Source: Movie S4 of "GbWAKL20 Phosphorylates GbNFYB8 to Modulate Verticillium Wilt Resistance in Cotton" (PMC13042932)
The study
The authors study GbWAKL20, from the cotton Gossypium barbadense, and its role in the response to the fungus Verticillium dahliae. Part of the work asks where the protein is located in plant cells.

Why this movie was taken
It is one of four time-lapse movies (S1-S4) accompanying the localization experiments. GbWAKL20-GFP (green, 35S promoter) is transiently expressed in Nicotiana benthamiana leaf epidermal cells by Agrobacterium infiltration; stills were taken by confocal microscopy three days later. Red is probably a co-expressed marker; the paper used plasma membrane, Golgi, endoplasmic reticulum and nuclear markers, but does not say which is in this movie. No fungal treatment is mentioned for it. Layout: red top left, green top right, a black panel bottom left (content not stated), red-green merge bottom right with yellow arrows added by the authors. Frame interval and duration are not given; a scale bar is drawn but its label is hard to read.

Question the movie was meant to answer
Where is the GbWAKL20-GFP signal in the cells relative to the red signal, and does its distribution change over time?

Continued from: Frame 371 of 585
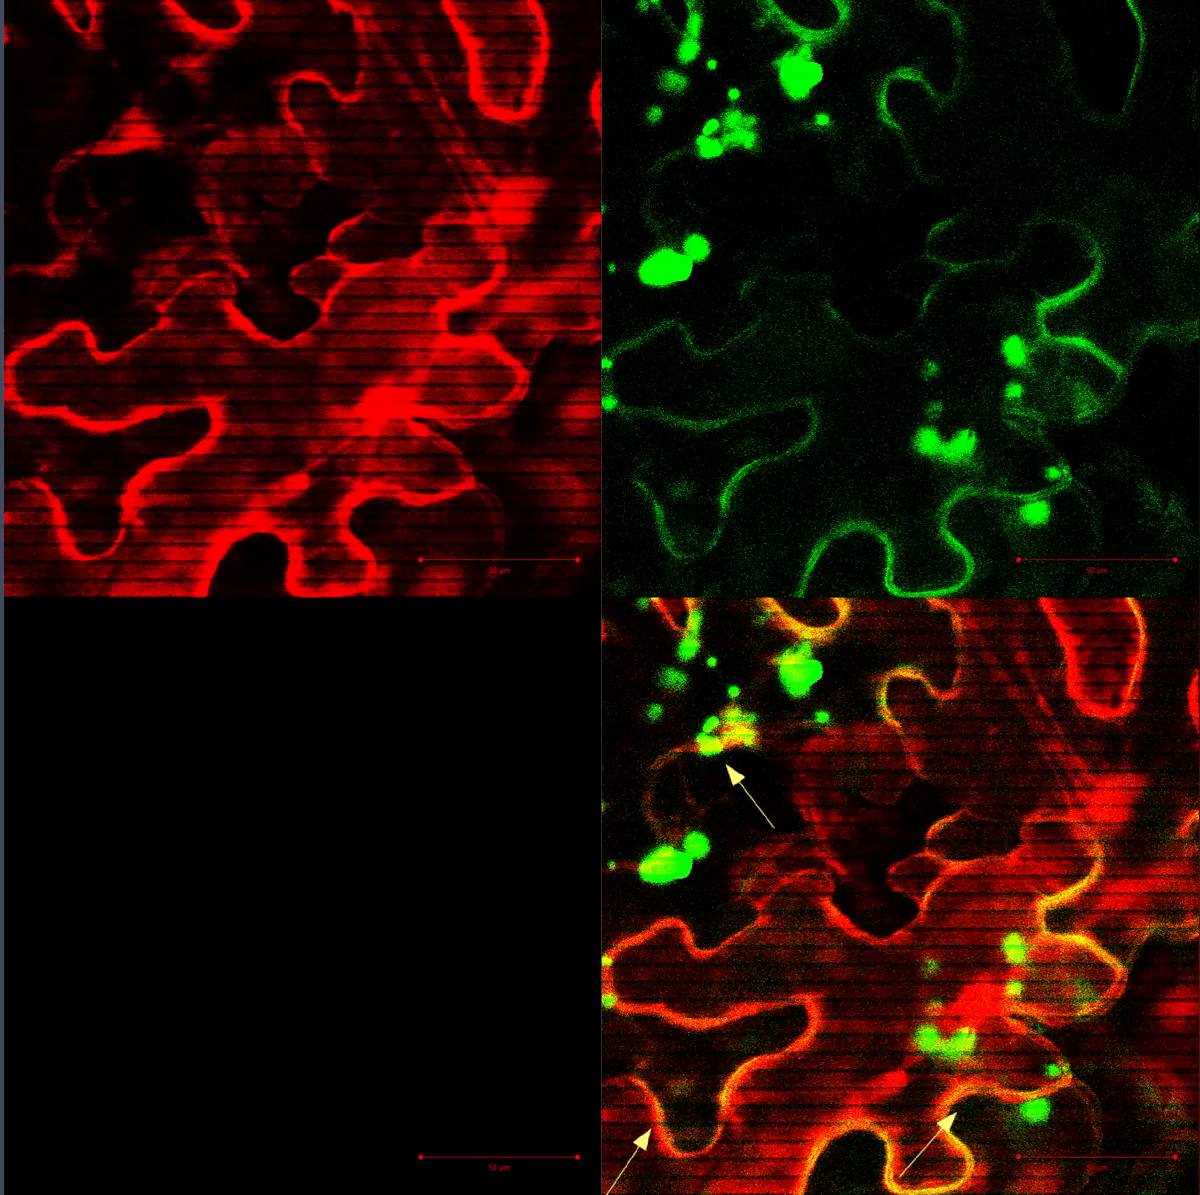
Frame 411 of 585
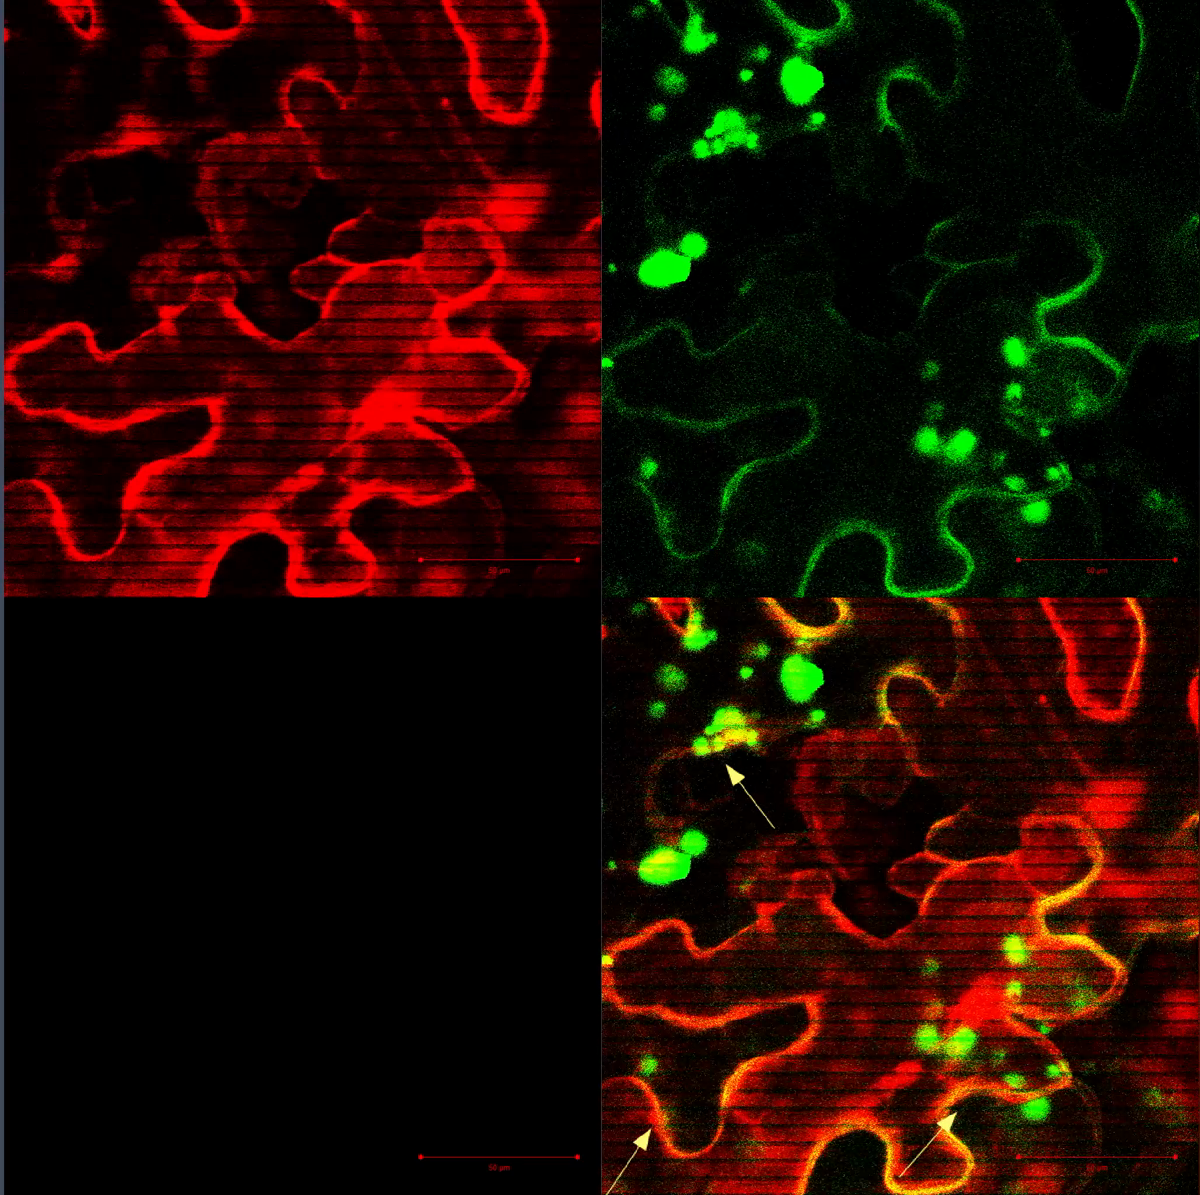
Streaming brings a receptor body back into the wedge-shaped cell. A GbWAKL20-GFP body emerges at the field edge where the linked pair had lodged, leaves the upper outline early in the interval and crosses the cell interior to the opposite edge, about 25 µm in all if the bar is 50 µm. It could be part of the pair. The upper outline it leaves stays no brighter than before, and such a path through the vacuole's space is probably along a thin cytoplasmic strand.

The lower lobe of the large cell also gains bodies. From mid-interval, small ones gradually appear in a line along its edge, beside the one already there; faint bodies sharpen elsewhere too, so some are probably only rising into focus.

In the upper-left cell, the gathered cluster resolves into a row of separate round bodies overlapping the marker. The elongated arrival has thus been packed in among them, not absorbed. Of the two small bodies above it, the outer one reaches a larger body at the cell's left upper edge and is no longer seen separately, while the inner one drifts about 7 µm toward the upper edge. The lobed mass beside the large cell's hub separates into two spheres, so it was at least two bodies.

ER-rich cytoplasm fills a rounded upper lobe without matching GFP. The outline pool stays steady.

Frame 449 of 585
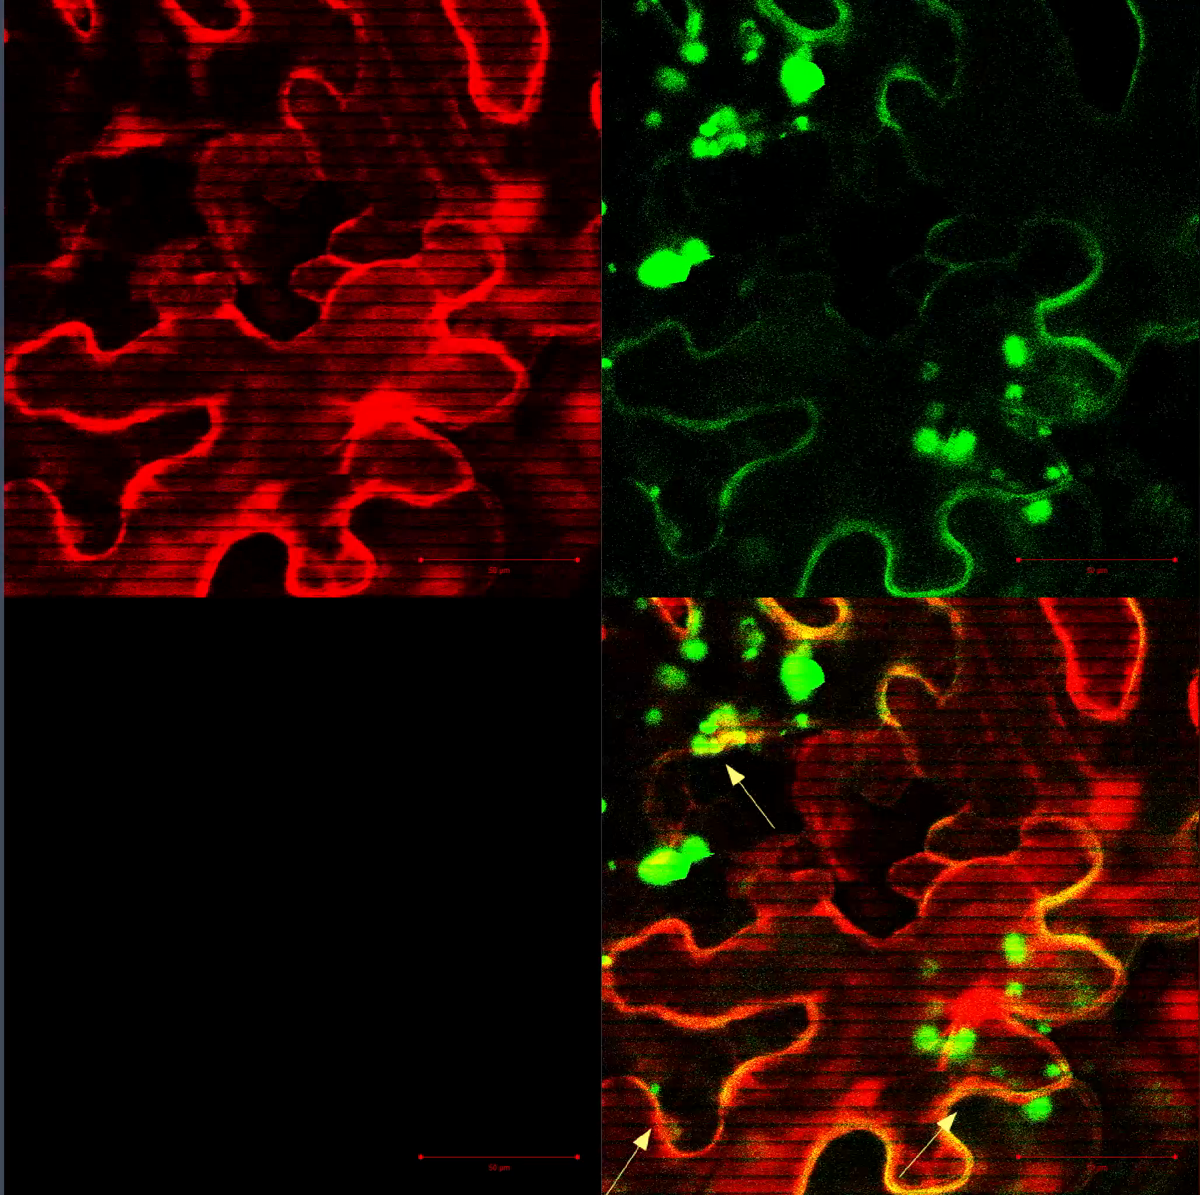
The receptor cluster in the upper-left cell stays with its ER-rich cytoplasm but rearranges. Its row of round GbWAKL20-GFP bodies packs into a tighter, slanted group, and from mid-interval small faint spots string out from it along the marker-bearing strand toward a body that had shifted several micrometres toward the cluster early on. That strand is probably an actin-supported route, although the spots' direction of travel is unresolved. Nearer the upper edge, the remaining small body that left the cluster moves up against two fainter bodies that have come into view there. Together they now look like a ring, most likely several packed bodies, although a membrane-bound compartment with a dim interior could look similar.

The row in the lower lobe proves temporary: one body fades early and fainter neighbours follow, so passage through focus is likely. In the wedge-shaped cell, the body that crossed its interior settles onto the opposite outline, then abruptly shrinks to less than half its area and stays there as a small bright spot. The rest of that outline does not brighten, so much of the body has probably left the focal plane; whether the spot lies in the membrane or in cortical cytoplasm is not resolved. The large cell's diagonal ER-rich strand spreads back into haze. The largest bodies stay nearly fixed.

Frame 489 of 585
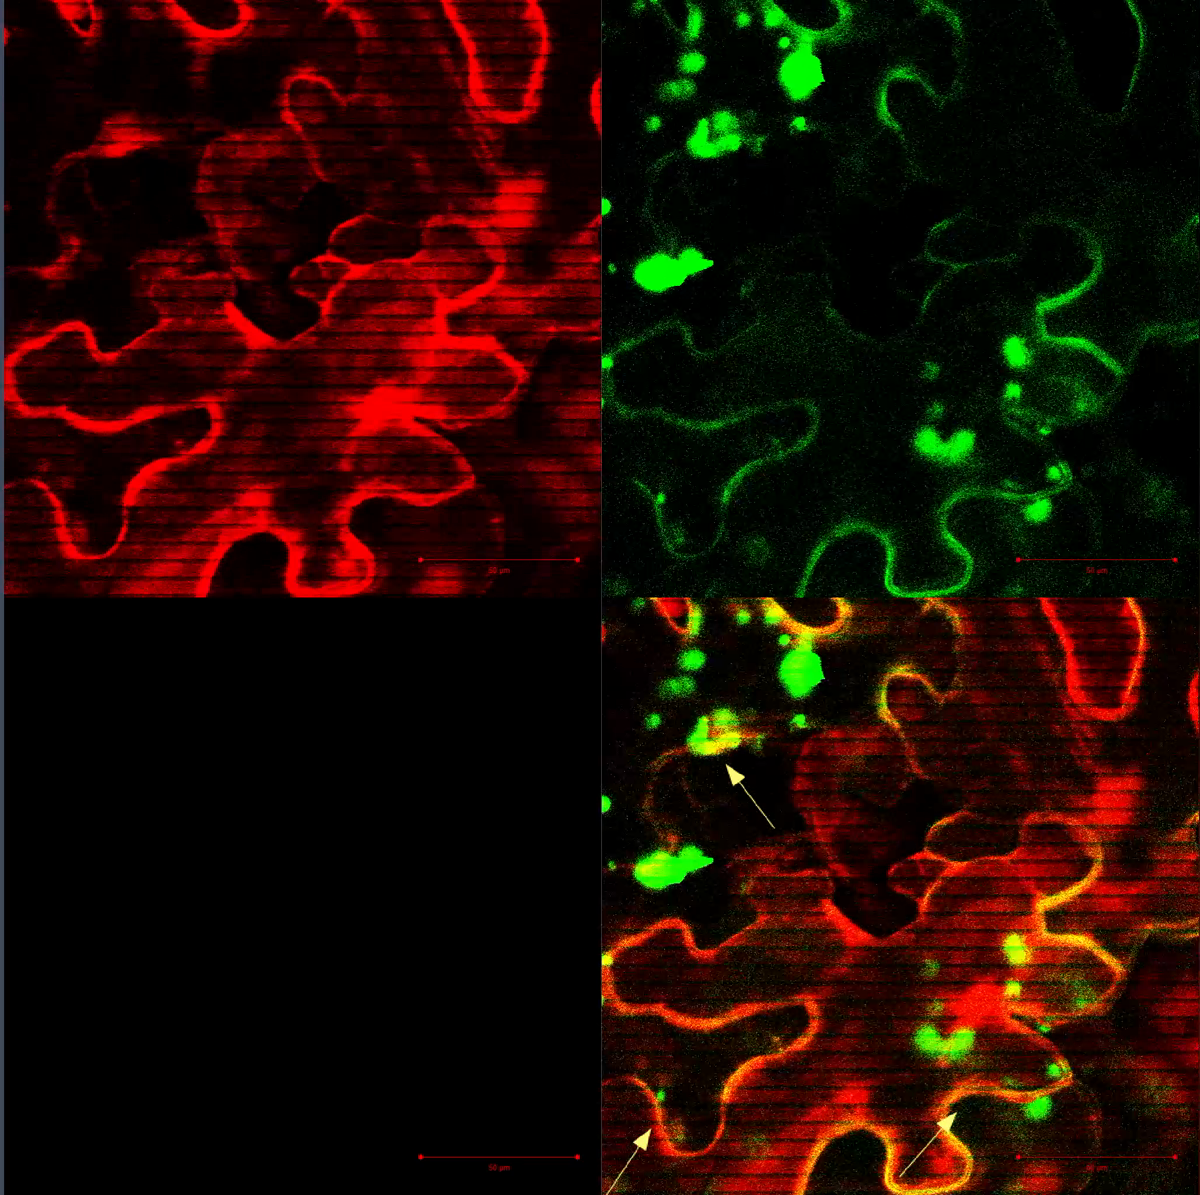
Streaming separates the apparent ring in the upper-left cell into distinct GbWAKL20-GFP bodies. The ring opens early, and at least two small bodies then spread toward the upper cell edge. The ring was therefore probably several packed bodies, not one compartment with a dim interior. Late in the interval one of them reaches the outline and signal there nearly doubles at that spot. Only the point of contact brightens, so this is probably the body's own light, not delivery to the membrane.

The gathered cluster stays in its ER-rich cytoplasm but loses its separate round outlines, becoming a lumpy, curved mass around a marker-rich patch. Tight packing or a small focal change is likely. Beside the large cell's hub, two spheres gradually join at their base into a U. They may be fusing, but touching bodies, or a third one beneath, would look the same.

Late in the interval, marker-rich cytoplasm overlaps two nearly stationary bodies above that hub more strongly, suggesting that ER flows around them; their overlap is thus changeable and does not prove that they are ER. Elsewhere, the large bodies and outline pool remain nearly steady.

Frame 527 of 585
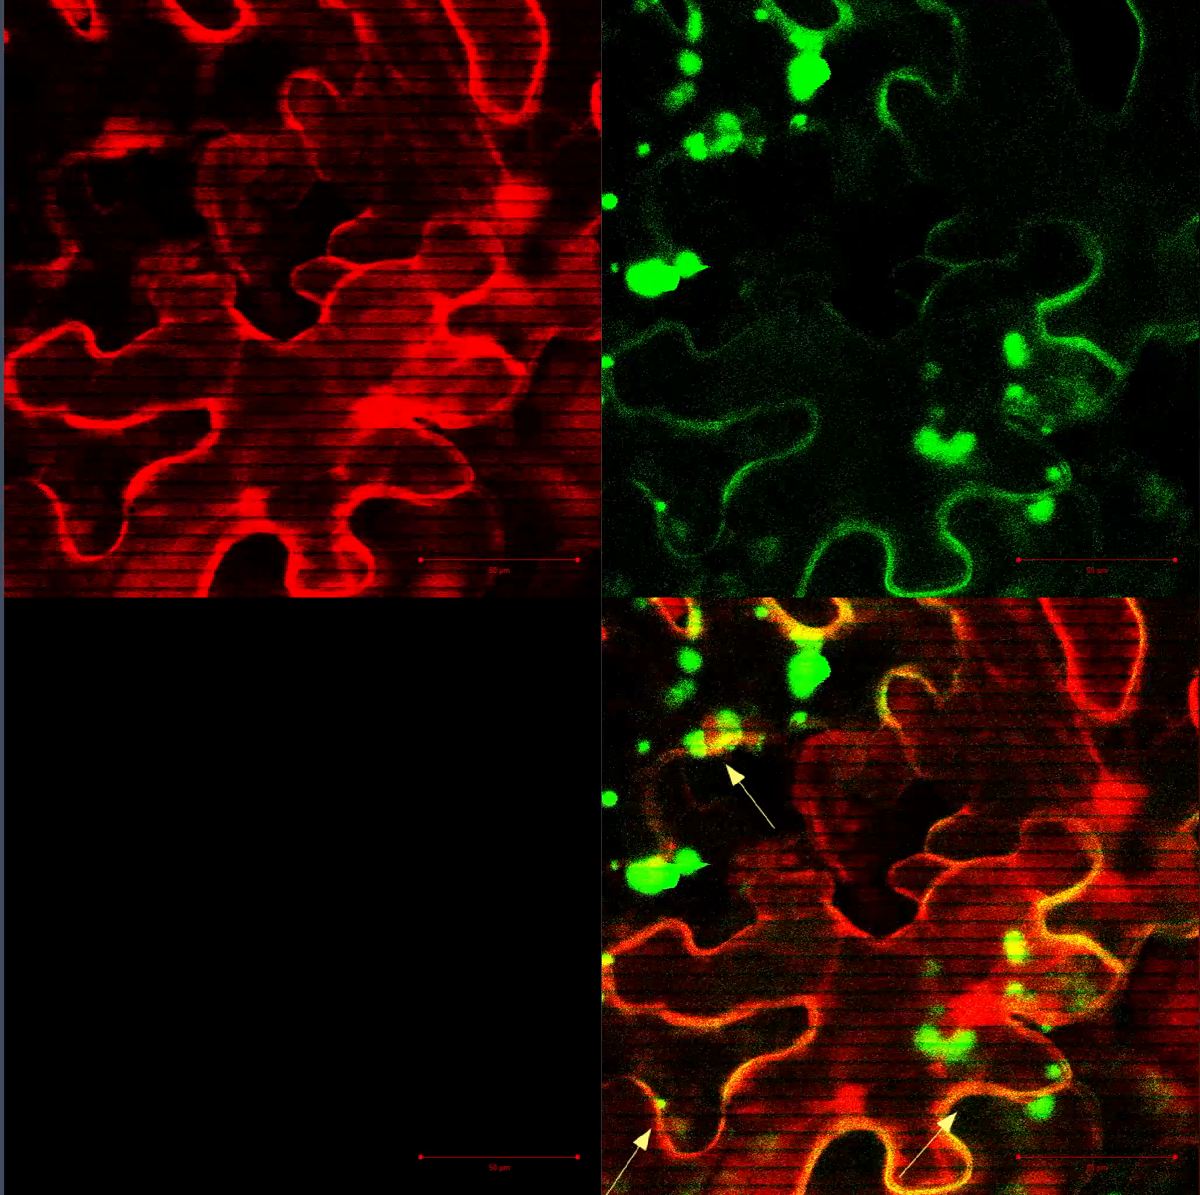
Receptor bodies now collect at the upper edge of the upper-left cell. The small GbWAKL20-GFP bodies that had spread toward it draw together gradually, filling the gap between the large body there and the cell outline. The outline looks thicker and brighter at this contact, late in the interval. However, the spot where one body first touched the outline returns to its earlier brightness once the body moves on toward this contact. Its visit therefore left no visible receptor there, and the bodies now at the contact probably also just lie against the membrane.

Elsewhere in this cell, a lone small body moves steadily about 9 µm, if the bar is 50 µm, toward the curved marker-bearing strand, as expected for cargo drawn along by streaming. At that strand's lower end, the large body and its smaller round neighbour shift together by less than 3 µm. They have stayed in contact for a long time, yet the narrow waist between them remains, so prolonged contact has still not led to fusion. The gathered cluster likewise shows separate lumps again, so its merged look was not fusion.

The U beside the large cell's hub persists without resolving whether its bodies fused. A small lobe's outline partly fades in both channels, indicating a focal shift.

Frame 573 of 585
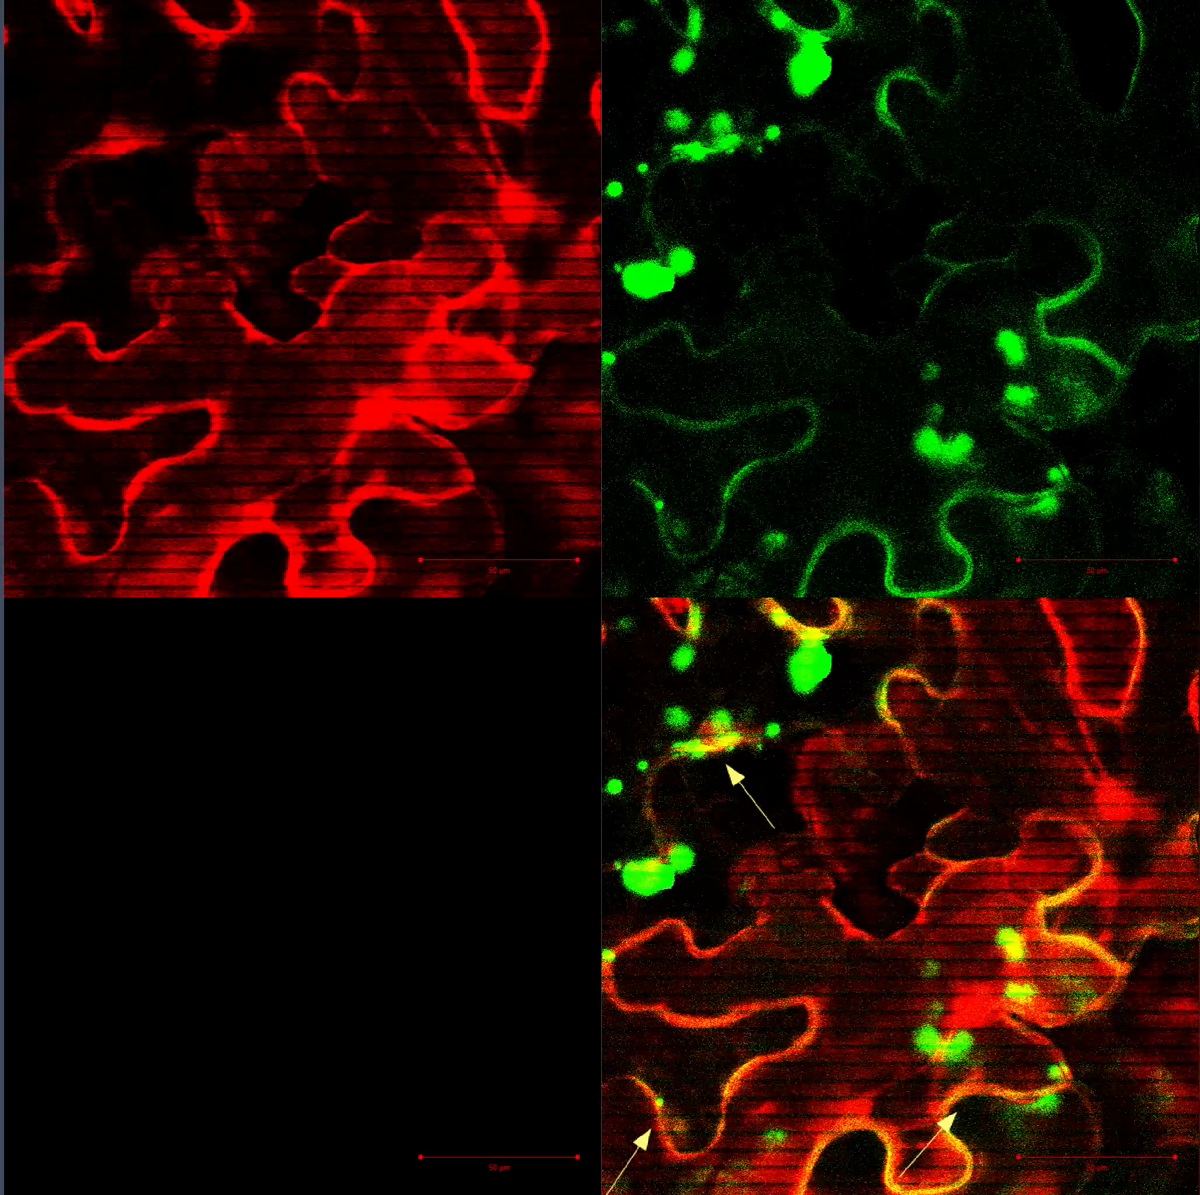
Receptor bodies converge again on the gathered cluster in the upper-left cell. The small GbWAKL20-GFP body below the large upper one waits for most of the interval, then runs about 8 µm toward the cluster late on, if the bar is 50 µm. Another body, to the cluster's upper left, also ends closer to it, and the lone small body covers about 7 µm to the curved strand early on and then waits there. Waiting followed or preceded by a directed run again fits actin-guided transport. The cluster itself flattens into a row of small lumps along its marker-rich strand, so its members are still rearranging rather than visibly fusing.

At the upper cell edge, another small body reaches the outline beside the large body early in the interval and comes to lie along it. It is still there, and signal at that spot has nearly doubled. This is the clearest lasting arrival at a cell edge in this cell, but the outline next to it does not brighten, so the body is probably docked in cortical cytoplasm; insertion into the membrane is not shown.

Marker-rich cytoplasm clears from rounded lobes and sharpens into strands in the large cell, as cytoplasm thins around the vacuole, though a slight focal shift and slow fading of the marker probably contribute. Bodies beside the hub also become clearer. The GFP thus remains in two pools, a steady cell outline and mobile bodies, with no demonstrated exchange.

